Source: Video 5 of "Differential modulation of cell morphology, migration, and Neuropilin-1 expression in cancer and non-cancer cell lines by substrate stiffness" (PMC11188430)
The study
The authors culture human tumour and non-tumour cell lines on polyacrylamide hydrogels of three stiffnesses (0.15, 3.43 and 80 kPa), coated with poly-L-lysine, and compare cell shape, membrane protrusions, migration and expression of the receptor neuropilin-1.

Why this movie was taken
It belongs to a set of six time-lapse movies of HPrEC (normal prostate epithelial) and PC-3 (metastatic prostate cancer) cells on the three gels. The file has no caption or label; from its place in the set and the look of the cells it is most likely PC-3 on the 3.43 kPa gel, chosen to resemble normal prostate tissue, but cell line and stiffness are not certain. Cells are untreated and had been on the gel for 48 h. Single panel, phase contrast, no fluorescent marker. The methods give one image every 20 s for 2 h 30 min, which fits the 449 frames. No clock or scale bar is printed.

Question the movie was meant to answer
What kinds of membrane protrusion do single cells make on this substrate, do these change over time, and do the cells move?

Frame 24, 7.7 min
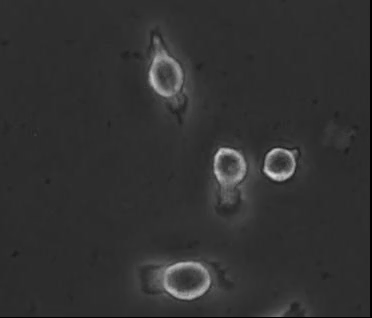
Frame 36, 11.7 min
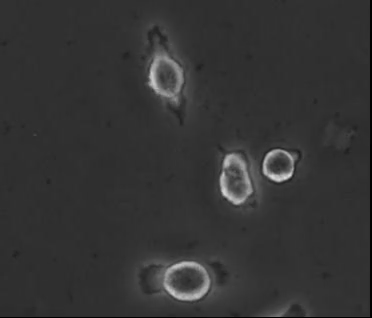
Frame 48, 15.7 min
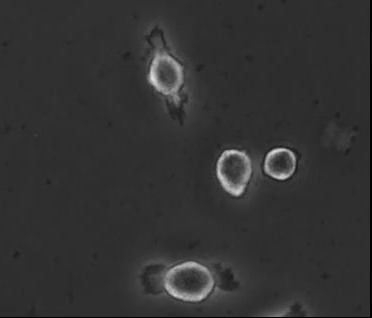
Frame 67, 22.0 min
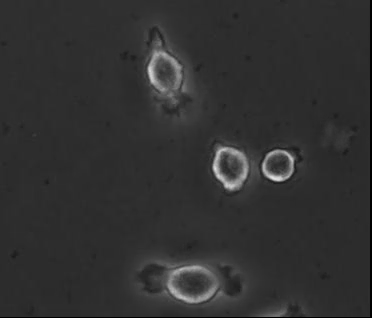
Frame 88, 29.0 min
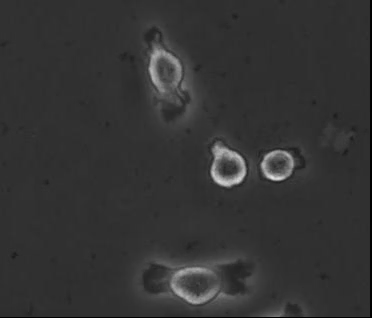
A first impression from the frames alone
The cell abandons its strongest protrusion, sets up a new one nearly opposite, and keeps reusing that second site for over two hours without migrating. Seen: the first foot fills with thick cytoplasm by 8-12 min, is pulled back by 17 min, and is not used again after a brief bump. From about 20 min a site on the nearly opposite side forms sheets, necks and prongs. The foot nearly vanishes around 128.6-132 min, then regrows at the same corner by 145-149 min. Inference: the reversal may be a polarity switch after failed grip at the first site, and the recurrence suggests a local memory such as residual adhesion, cortical Rac/actin state or a better-coated gel patch. What stands out is a polarity axis that lasts hours while net movement stays near zero.

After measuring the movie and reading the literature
Cell may regrow its foot from left-behind spot
One cancer cell on a soft gel lunged one way, left a small dark spot at its opposite corner, was pulled back, and grew its next foot out through that spot, then kept a foot on that side for most of two hours with almost no net movement.

What is untested comes first. Phase contrast shows no adhesion proteins, Rac or myosin, and no second movie of PC-3 on this gel is listed. The cause of the reversal therefore cannot be proved here, and everything below rests on one cell and one reversal.

The supplement identifies the movie as PC-3 on 3.43 kPa gel. The larger of two neighbouring round cells extends a foot downwards, cytoplasm pours into it, and by frame 51 the cell is round again. From frames 52-56 a foot grows at the upper-left corner. After drift correction the early foot points to about 296 degrees and the later one to 102-124 degrees. The body ends 4.6 px from where it started, about a quarter of its radius.

'Keeps reusing' is too strong. It is mostly one persistent foot changing size and shape, with a single real gap: extent is below 5 px around frames 387-413 and no sheet is visible at 390-402. The foot regrows about 2.5 px from its birthplace, but one such return could be chance about one time in nine. The first side was also not wholly silent, with a bump at frames 64-70 and five brief later ones.

The new site may not have been chosen afresh. During the lunge a dark dot appeared on the gel at the vacated corner, stayed put while the cell edge was about 20 px away, and the new foot came out through it. It was darker than empty gel and the place is clean later, so it is not lasting debris. A residual attachment seeding the next foot is the simplest reading, at about even odds.

Evidence against it: a dark mark on the other vacated side stayed to frame 400 and led to no lasting foot, though it may be gel debris. In Video 6 a cell that let go abruptly at one end did not rebuild there in the frames viewed. No dot precedes the late regrowth, where a mark on the gel cannot be told from one inside the cell.

Fixed sides are ordinary in this field: the other three tracked cells also keep theirs. One cell at 80 kPa was moderately persistent and a blebbing cell at 0.15 kPa was not; neither is a matched control.

The paper classifies protrusions and tracks migration but reports no angular reuse in what I read. Its Figure 3A appears to show another cell switching sides. Adhesions that stabilise lamellipodia locally on soft gel are known, as are footprints and retraction-fibre memory after division. This is a single example of a known kind.

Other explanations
1. Internal cortical or centrosome polarity axis (about 20%). For: regrowth after a gap with no visible mark. Against: the first growth coincides with a mark. The body was in the same place both times, so gel and cell memory cannot be separated.
2. Stickier coating or cell-laid footprint (about 15%). For: the other three tracked cells also keep fixed sides (one measured, two by kymograph). Against: unmeasured, and tips wander about 6 px SD at frames 120-240.
3. Neighbour effect (about 5%). For: this cell's late foot and the neighbour's foot point broadly away from each other. Against: the neighbour was there when the foot pointed south.
4. Chance (about 10%). One regrowth in a 30-degree window of about 280 usable degrees is about 0.11 by chance (my arithmetic); with n = 1 the late regrowth is weak evidence.
5. Drift, splice or focus artefact: rejected.

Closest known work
Nearest opened: PMC4167701 (passages). Fibroblasts on fibronectin-coated 7.4 kPa polyacrylamide lack stable edges, and filopodial adhesions locally stabilise lamellipodia and allow protrusion-retraction cycles. Same: local adhesion focuses lamellipodial cycling on soft gel. Differs: integrin imaging, spreading fibroblasts, no lunge and reversal. What is left as new: a spot left at the rear during a lunge that coincides with the next dominant foot, in one PC-3 cell on poly-L-lysine gel.
PMC8257581 (opened, passages): MDCK cells leave footprints and turn back toward visited areas. Same: return to visited ground, little net spread. Differs: whole-cell migration over long times.
PMC7614879 (opened, passages): retraction fibres guide daughter respreading. Differs: mitosis.
PMC5436877 (abstract): model coupling adhesion and polarity. PMC12757058 (abstract): seesaw between competing protrusions. PMC4029798 (abstract): Rac1-driven lamellipodia in PC-3.
Eight searches gave no report of this exact sequence.

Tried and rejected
Drift: corrected. First tracker run used seeds offset by the title strip; redone. Sectors facing the neighbour were not used. C and D tracking fails near 29-39 min, so those cells are qualitative. Dot as lasting debris: rejected, as it is absent when exposed. Thin sheet never leaving the corner: rejected for frames 390-402 at this resolution; a finer fibre cannot be excluded. Automatic search for compact dots near all cells (57 hits) was dominated by static specks and protrusion tips, so it gives no reliable rate of remnant reuse. Video 4 and 6 persistence values are one unmatched cell each.

